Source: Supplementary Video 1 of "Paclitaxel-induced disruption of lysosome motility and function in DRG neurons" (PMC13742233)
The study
The authors inject mice with paclitaxel, a microtubule-stabilizing chemotherapy drug that can cause painful neuropathy, or with vehicle. They culture sensory neurons from the dorsal root ganglia (DRG) and examine their lysosomes and related signalling.

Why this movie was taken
It is one of a pair of live recordings, paclitaxel and vehicle. The figure legend gives Video 1 as paclitaxel; nothing in the frames confirms this. The C57BL/6 mouse received 4 mg/kg every other day, 16 mg/kg in total; the drug was given to the animal before culture. Neurons were imaged on day 4 in culture after one hour in LysoTracker Red DND-99 (red), a dye for acidic compartments, mainly lysosomes. Single panel, with no labels, clock or scale bar. Spinning-disk super-resolution microscope, 100x; Z-stacks every 5 s for 5 min. How the stacks were projected is not stated. The text describes imaging the cell body, although the legend counts axons.

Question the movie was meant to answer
How are lysosomes distributed, and how do they move, in DRG neurons from a paclitaxel-treated mouse?

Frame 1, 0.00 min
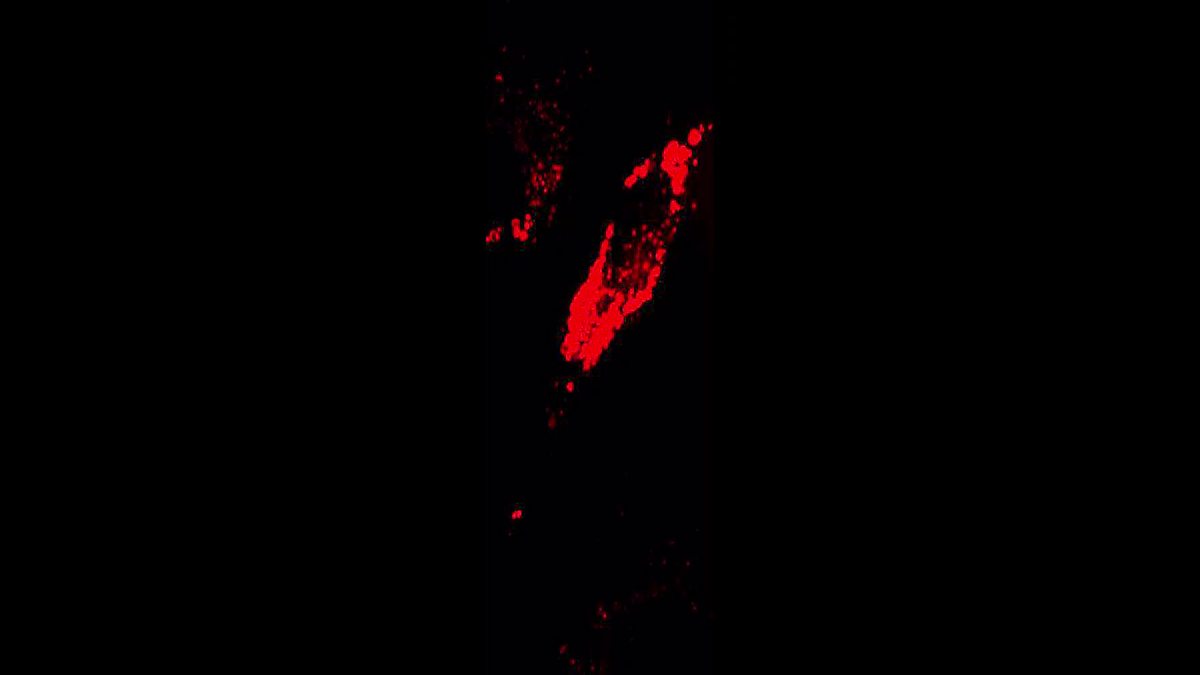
A sensory neuron degrades worn-out proteins, organelles and endocytosed cargo in lysosomes, which V-ATPase proton pumps keep acidic. LysoTracker enters cells freely and is trapped by protonation, so it marks acidic compartments: mostly lysosomes, plus late endosomes and autolysosomes. In neurons generally, kinesins carry these organelles outward along microtubules and dynein brings them back toward the cell body. Paclitaxel stabilizes those microtubules, but here it was given to the mouse days before imaging, so the recording probes a lasting effect on where lysosomes sit and how they move, rather than acute drug action.

At the start, one cell, probably the neuronal soma, holds a large, strongly polarized store of acidic organelles. They crowd into one tapering end and continue along both flanks, with a separate cluster toward the opposite end. Between them lies a region with only small, dimmer puncta and dark gaps; part of it may be the nucleus, though nothing here labels it. Saturated signal merges the packed organelles, so neither their number nor their acidity can be judged. Neighbouring cells or processes, unidentified without a marker, contain sparser, mostly smaller puncta. One frame cannot show transport, and without the vehicle movie this crowding cannot be attributed to paclitaxel.

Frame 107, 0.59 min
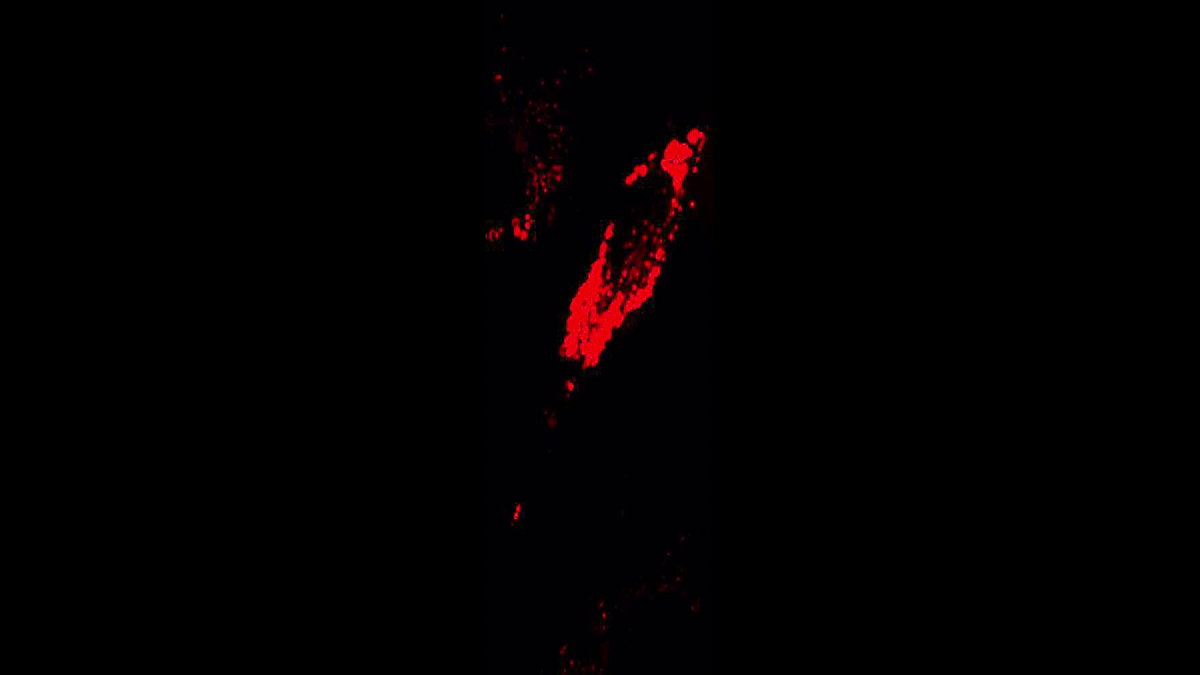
Over about 35 seconds, the neuron keeps most of its acidic organelles in place and moves only a minority by short steps. The packed tapering end and the opposite cluster hold their positions, consistent with crowding or tethering, though saturation would hide movement inside them. Looser organelles along the connecting flank are more mobile: a compact group below the upper cluster loosens into smaller puncta by about 0.4 min, and the dim puncta in the central region rearrange without a clear common direction. The loosening probably reflects neighbouring lysosomes separating; fission or a shift in depth could look similar.

Just outside the tapering end, organelles already move both ways, as if inside an unlabelled neurite. A small punctum lies beyond the packed tip by 0.17 min, and one is beside the bright, stationary organelle ahead of the tip by 0.33 min. Meanwhile a dimmer punctum farther out moves in toward that bright organelle between about 0.33 and 0.58 min, probably on dynein. Still farther out, an isolated pair turns within about 15 s from side by side to nearly end to end, then spreads apart slightly, perhaps aligning along a microtubule. No sustained long-distance run is evident, although a fast one could escape this sampling, and paclitaxel's contribution remains untestable here.

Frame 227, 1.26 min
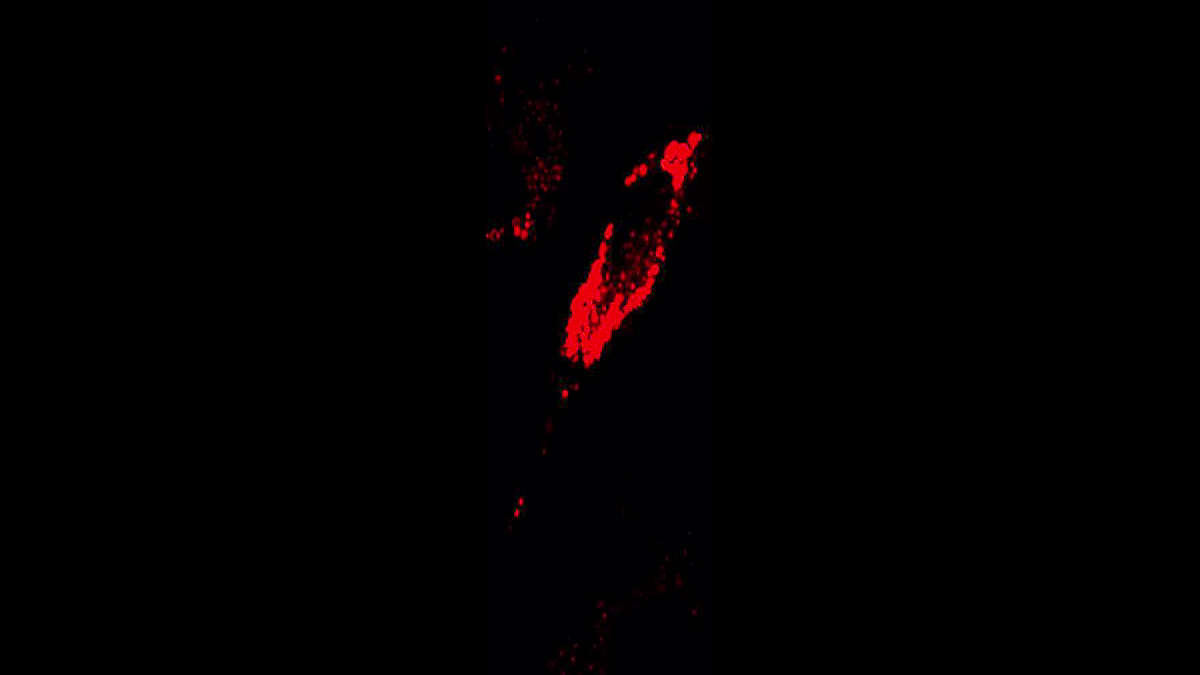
The neuron now sends acidic organelles outward beyond its crowded tapering end at very different speeds, while most of the store stays put. A small punctum emerges just beyond the packed tip at about 0.85 min and creeps outward. The brighter organelle ahead of it, still until then, also begins shifting away from the cell. A dim organelle travels much faster: it appears next to the bright one at 1.08 min and lies farther out in each of the next two stacks, covering nearly a fifth of the cell's length in 10 s. It may be the dim organelle that had earlier come inward, now reversing, but the two cannot be linked with certainty.

These organelles roughly line up with the isolated pair, so the pair probably lies in the same unlabelled neurite leaving the tapering end. The pair keeps separating, mainly because its nearer member shifts toward the cell body. Outward steps probably reflect kinesin and the inward shift dynein, though motors and microtubule polarity are not shown.

Inside the cell, central puncta still jostle without net direction, and gaps in the packed mass become slightly clearer, from small rearrangements or a dimmer signal.

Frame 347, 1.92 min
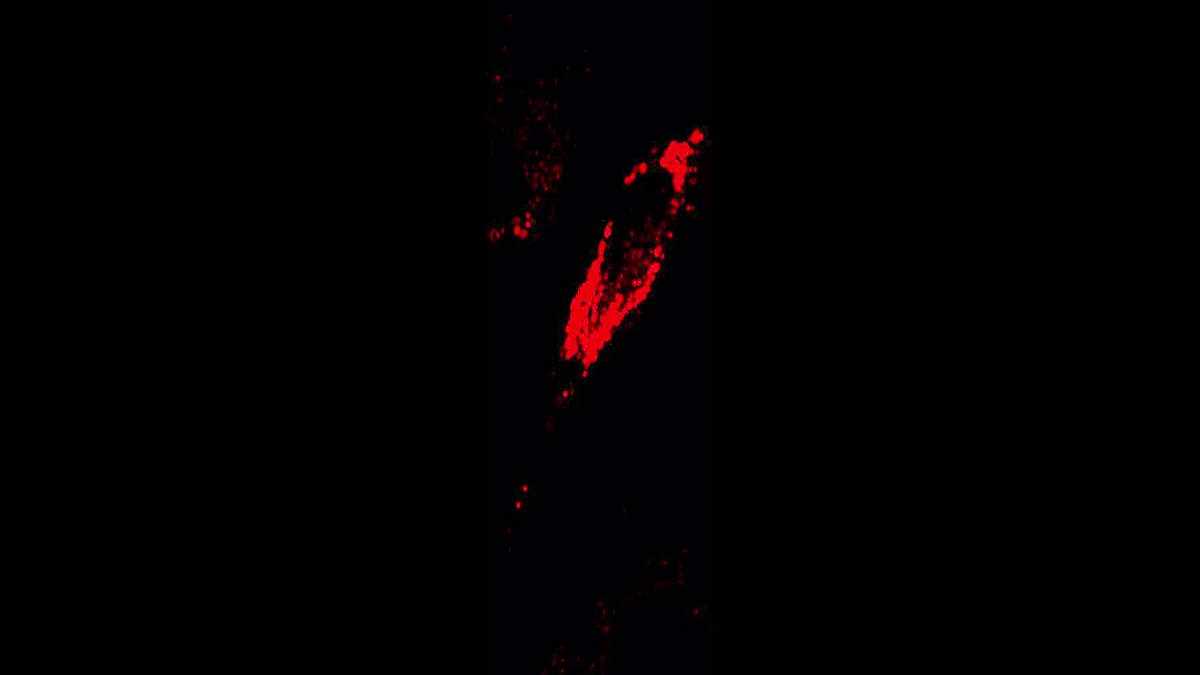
The neuron carries one dim acidic organelle on a sustained outward run along the presumed neurite, while its main store stays anchored. The organelle that set out at 1.08 min lies farther out again at 1.33 min. A dim punctum is then beside the nearer member of the isolated pair at 1.42 min, just beyond the farther one at 1.50 min and well past both by 1.58 min. The even progress suggests one organelle, although it crosses brighter ones and 5 s sampling leaves some doubt. If so, it covered about half the cell's length in 30 s before slowing to a creep, probably on kinesin.

Both members of the pair meanwhile shift toward the cell body; the nearer one travels farther, so their gap widens. Opposite movement in the same stretch suggests independent, probably dynein-driven steps rather than drift of the neurite.

Nearer the soma, the brighter organelle has stalled after its brief outward step, and the punctum released at about 0.85 min edges up beside it. A new punctum separates from the packed tip by 1.92 min. Central puncta keep rearranging locally, and the dark zone beside them remains largely empty, consistent with a nucleus excluding lysosomes.

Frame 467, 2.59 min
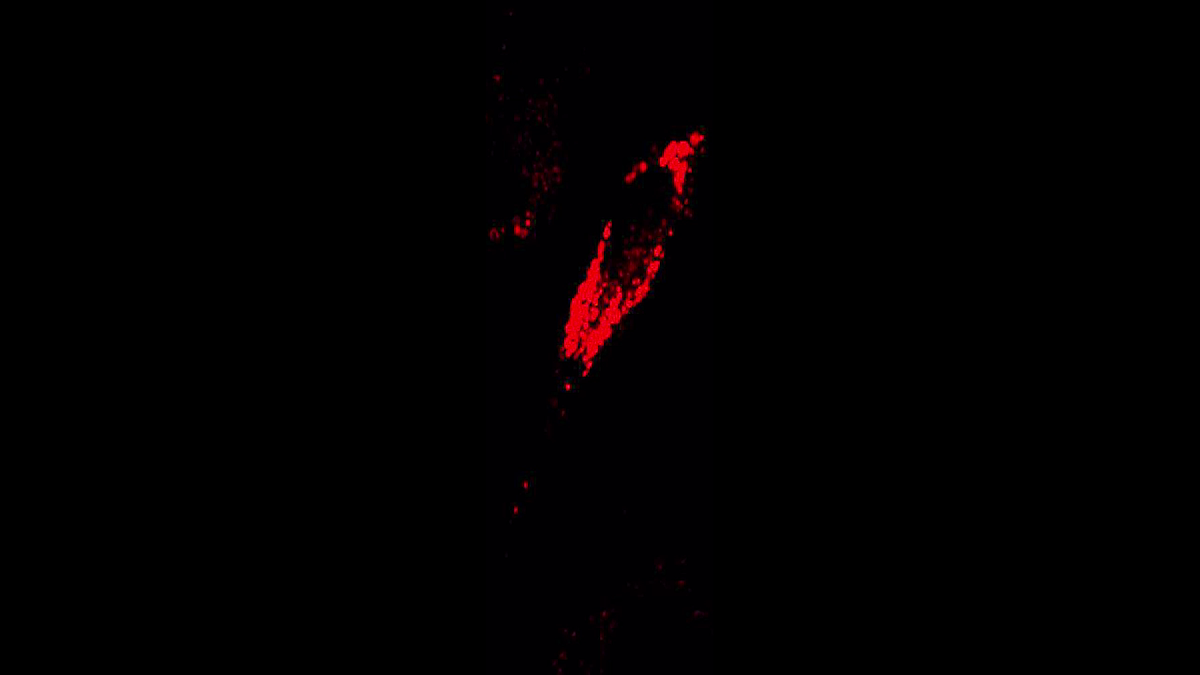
The neuron moves one exported organelle past another that is returning, so traffic in the presumed neurite depends on the individual organelle. The bright organelle that had stalled just outside the soma creeps back toward it until about 2.4 min. The dimmer one released from the packed tip at about 0.85 min appears to slip past it at about 2.0 min and steps outward, slowing by about 2.35 min. That release therefore probably became real export, although the two overlap as they cross. In the isolated pair, the outer member reverses and moves away from the cell as the inner one edges closer; most of this separation is over by about 2.3 min, then both nearly pause. Such reversals and pauses are typical of lysosomes carrying both kinesin and dynein, though tethering or obstacles could also cause pauses.

The punctum that separated from the packed tip at 1.92 min does not get away: it rejoins the tip by about 2.4 min, and the tip later protrudes again.

Inside the soma, rounded organelles shift within the cleft between the two packed flanks. Other gaps are clearer too, but neighbouring cells also dim, so photobleaching probably contributes; this is not evidence of dispersal or lost acidity.

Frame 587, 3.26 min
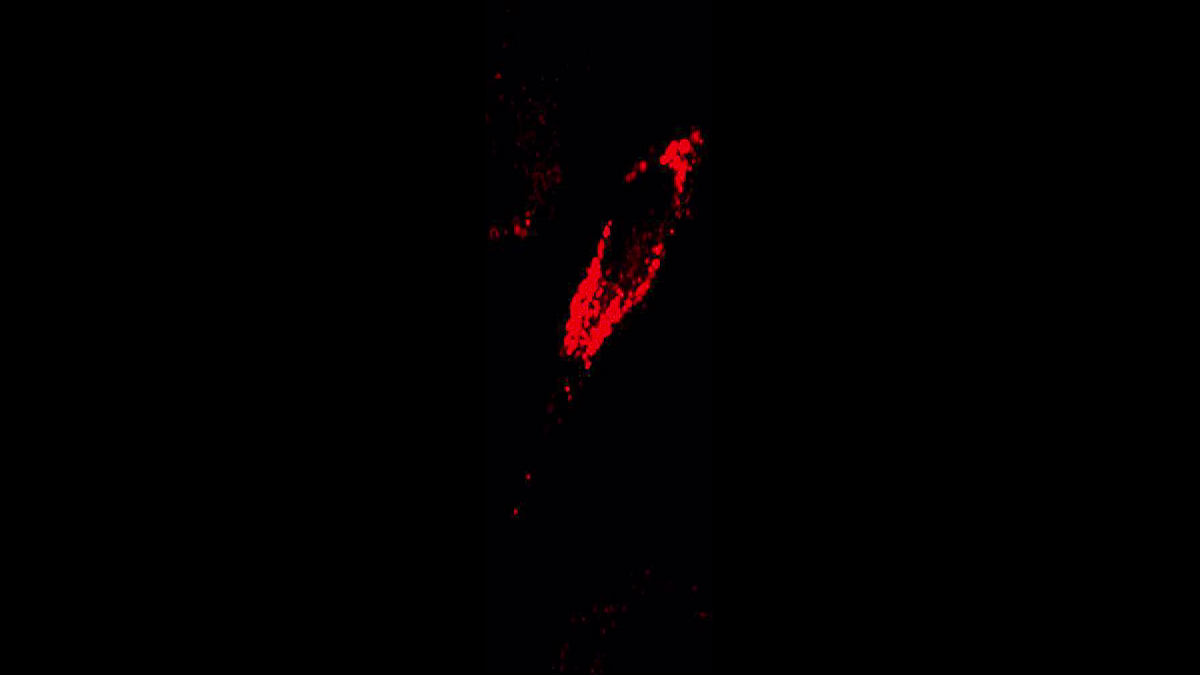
The neuron exports another acidic organelle from its crowded tapering end, and this one leaves more steadily than the earlier escape. The protruding punctum detaches by about 2.7 min, steps outward in successive frames to draw alongside the stalled bright organelle by about 3.0 min, and lies just beyond it by 3.26 min. The bright organelle barely moves, so the two probably differ in motor engagement or tethering, or use different tracks, rather than being blocked by a shared obstacle. Kinesin-driven transport is the likeliest cause of the steady outward movement, though no motor is labelled. The organelle exported earlier takes a short further step outward at about 2.8 min and then rests.

Further along the presumed neurite, the inner member of the isolated pair resumes a slow approach to the soma from about 2.8 min, while the outer one stays nearly still. Transport therefore remains bidirectional and specific to individual organelles.

The main store keeps its overall arrangement, with only local shifts in the cleft. Release of single organelles neither depletes it nor shows a paclitaxel effect.

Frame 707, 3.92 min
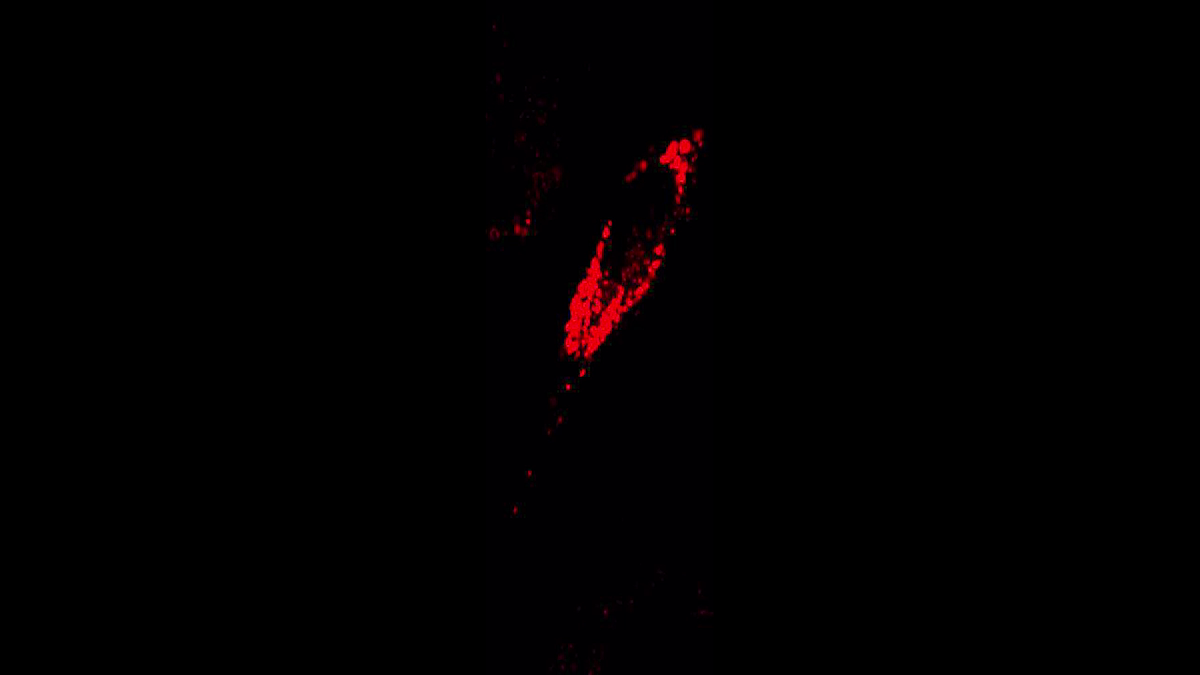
The neuron now carries its latest exported organelle farther into the presumed neurite, where it catches up with the one exported before it, and a further organelle leaves the packed tip. The exported one nearly pauses until about 3.4 min, then moves outward almost continuously, so its run resumes rather than ending beside the stalled bright organelle. By about 3.8 min it overlaps the earlier export, and at 3.92 min a dim punctum lies ahead of the brighter one; which of the two leads cannot be told. 

The organelle at the tip stands clear at 3.42 min, merges back at 3.50 min and separates again by about 3.6 min, then only creeps. It has left the crowd without entering a sustained run, so detachment and processive transport look like separate steps. Kinesin may need to engage fully, or weak dynein pull or tethering may hold it back. The bright organelle just ahead stays in place, and the isolated pair barely moves, so neighbours behave differently even while one travels steadily.

Inside the soma, the cleft between the packed flanks opens a little near the tip as organelles shift locally. Continued dimming probably exaggerates this, and the main store stays in place.

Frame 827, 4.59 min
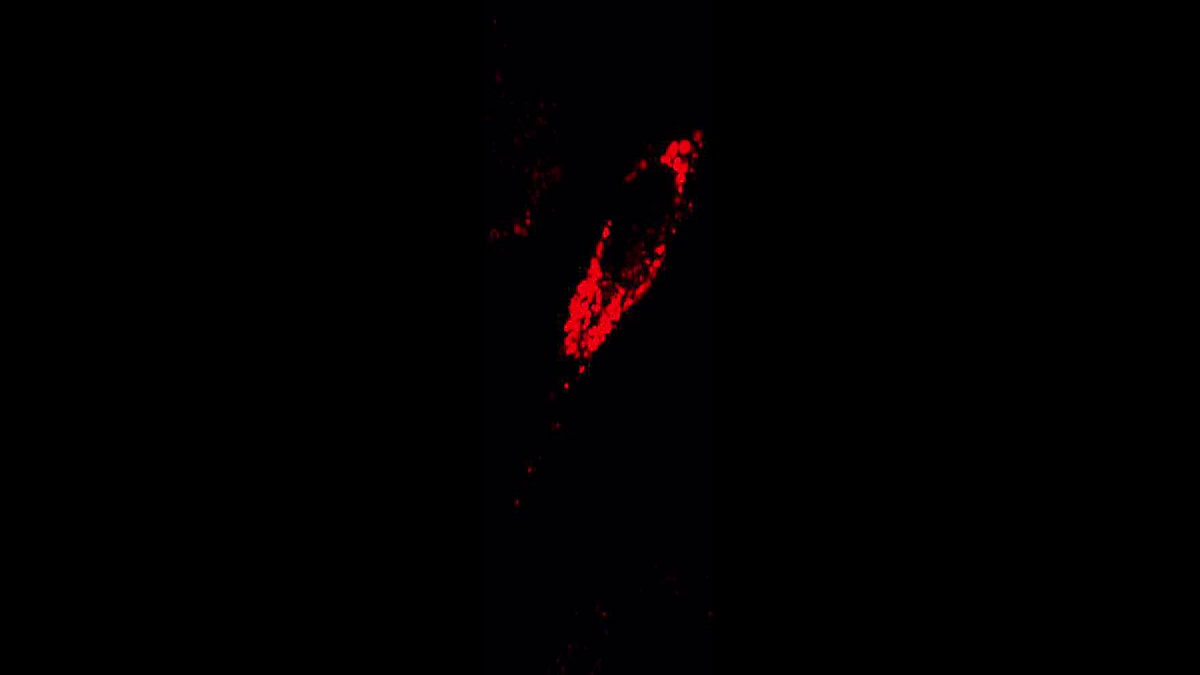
The neuron's exported organelle slows almost to a halt, so what looked like a sustained run is really travel broken by long pauses. It barely moves until about 4.4 min, then edges outward again, while the dim punctum just ahead of it creeps outward and becomes hard to follow. The organelle newly outside the packed tip creeps outward until about 4.2 min, then reverses and slips back toward the soma. This supports the idea that leaving the crowd does not commit an organelle to outward transport; opposing motors or a tether could produce such a reversal.

Farther out, the isolated pair now moves toward the soma. The outer member creeps inward through much of the interval and the inner one steps in only at about 4.4 min, so their gap narrows. Because the exported organelle does not move inward with them, retraction or drift of the neurite cannot explain this; separate dynein-dominated steps probably do.

In the soma, organelles in the cleft rearrange into a more linear group while both flanks hold position. Neighbouring cells fade further, so the dimming is not special to this neuron. Photobleaching is the likeliest cause, although light-induced loss of acidity would look the same.

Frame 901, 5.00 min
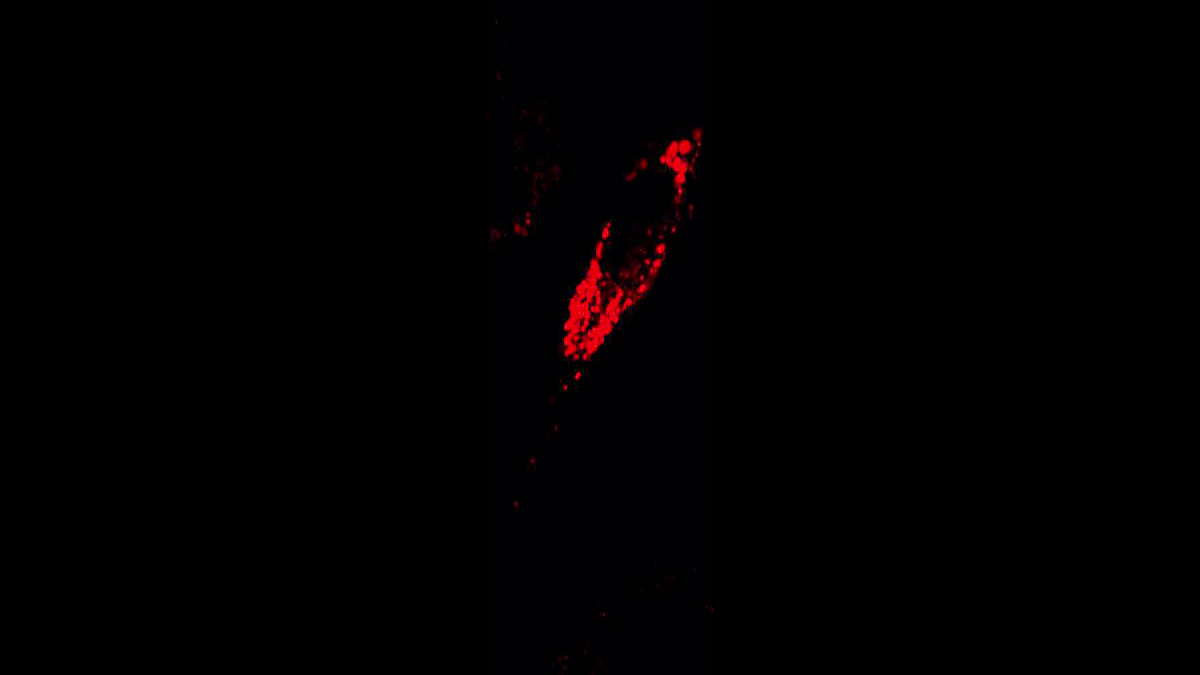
By the end of the recording, the neuron has moved the hesitating organelle farther outside its packed tip. After its earlier backward slip, this organelle stays nearly still until about 4.8 min, then steps outward through 4.93 min and slows. It has not rejoined the store, which supports separate detachment and transport steps; late kinesin engagement or release from a tether could explain the delay. The bright organelle ahead barely shifts, and the exported one nearly pauses, creeping outward only in the last frames.

Farther out, the inner member of the isolated pair keeps moving toward the soma, probably on dynein, and slows after about 4.9 min. The outer one has stopped its inward creep, so their gap widens again.

The soma's main store holds its arrangement, with only small shifts in the cleft. Over five minutes, then, this neuron kept most visible acidic organelles locally confined, a few moved intermittently in both directions, and one dim organelle probably made a fast outward run. Whether that balance reflects paclitaxel requires quantified comparison with vehicle-treated neurons.

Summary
Neurons keep degradative organelles acidic with proton pumps and, in general, position them using outward kinesin and inward dynein on microtubules. LysoTracker marks these compartments, mostly lysosomes. From 0 to 5 min, this cell, probably a neuronal soma, kept most of its store in one tapering end, along both flanks and in an opposite cluster, with local jostling between them. A dark central zone probably contains the nucleus.

A minority moved along a presumed neurite. From about 0.6 to 5 min, the inner member of a distant pair travelled toward the soma with pauses, while its partner moved little and reversed direction. One dim organelle probably ran outward past that pair between 1.08 and 1.58 min, covering about half the cell's length in 30 s. Slower exports left the packed tip: one emerged at about 0.85 min and passed a stalled bright organelle at about 2.0 min, and another detached by 2.7 min. A tip punctum seen at 1.92 min rejoined by 2.4 min. A last one separated for good by about 3.6 min, slipped back after 4.2 min and stepped out again after 4.8 min. The store outlasted these departures. Dimming, also seen in neighbouring cells, probably reflects photobleaching and made individual organelles easier to separate.

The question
The movie answers the question partly. Acidic organelles are strongly polarized and perinuclear, a pattern present at 0.00 min and retained at 5.00 min. Most stay confined; a few move in both directions, mostly slowly and intermittently, with one probable fast run. Frames at 0.00, 1.26, 2.59, 3.92 and 5.00 min show the pair separating, mainly through inward movement of one member. In the companion vehicle movie, organelles also crowd around a nucleus-like gap and where the neurite begins, so this crowding alone is not a paclitaxel sign. The vehicle neurite holds more visible organelles, roughly twice as many or more for its displayed length, and many move in both directions. Display levels, dimming and possibly scale differ, saturation hides motion inside this store, and 5 s sampling may miss fast runs. One cell per treatment cannot show whether paclitaxel altered distribution or transport.

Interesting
First, export may have two steps: escape from the packed tip, then motor engagement. The rejoining organelle and the one that slipped back support this, but two examples give only low to moderate confidence. Faster imaging with labelled microtubules, plus perturbation of Arl8–kinesin or the dynein adaptor JIP4, could test it.

Second, a neighbouring cell contains a ring-like acidic profile, visible at 1.26 and 2.59 min. It could be an enlarged endolysosome with a dim core, or small organelles encircling something. Confidence is low. LAMP1 labelling, a dextran cargo and electron microscopy would distinguish these.

Third, the store crowds where the presumed neurite begins, perhaps because dynein gathers organelles there or entry is limited. In other neurons, disturbing endoplasmic reticulum tubules leaves enlarged, less mobile lysosomes held just before the axon (PMC8302662). The crowding is clear, but its cause is a guess, and the cell's elongated shape leaves its neuronal identity unproven. βIII-tubulin, ankyrin-G and nuclear labels, with dynein inhibition in both treatment groups, could test this.

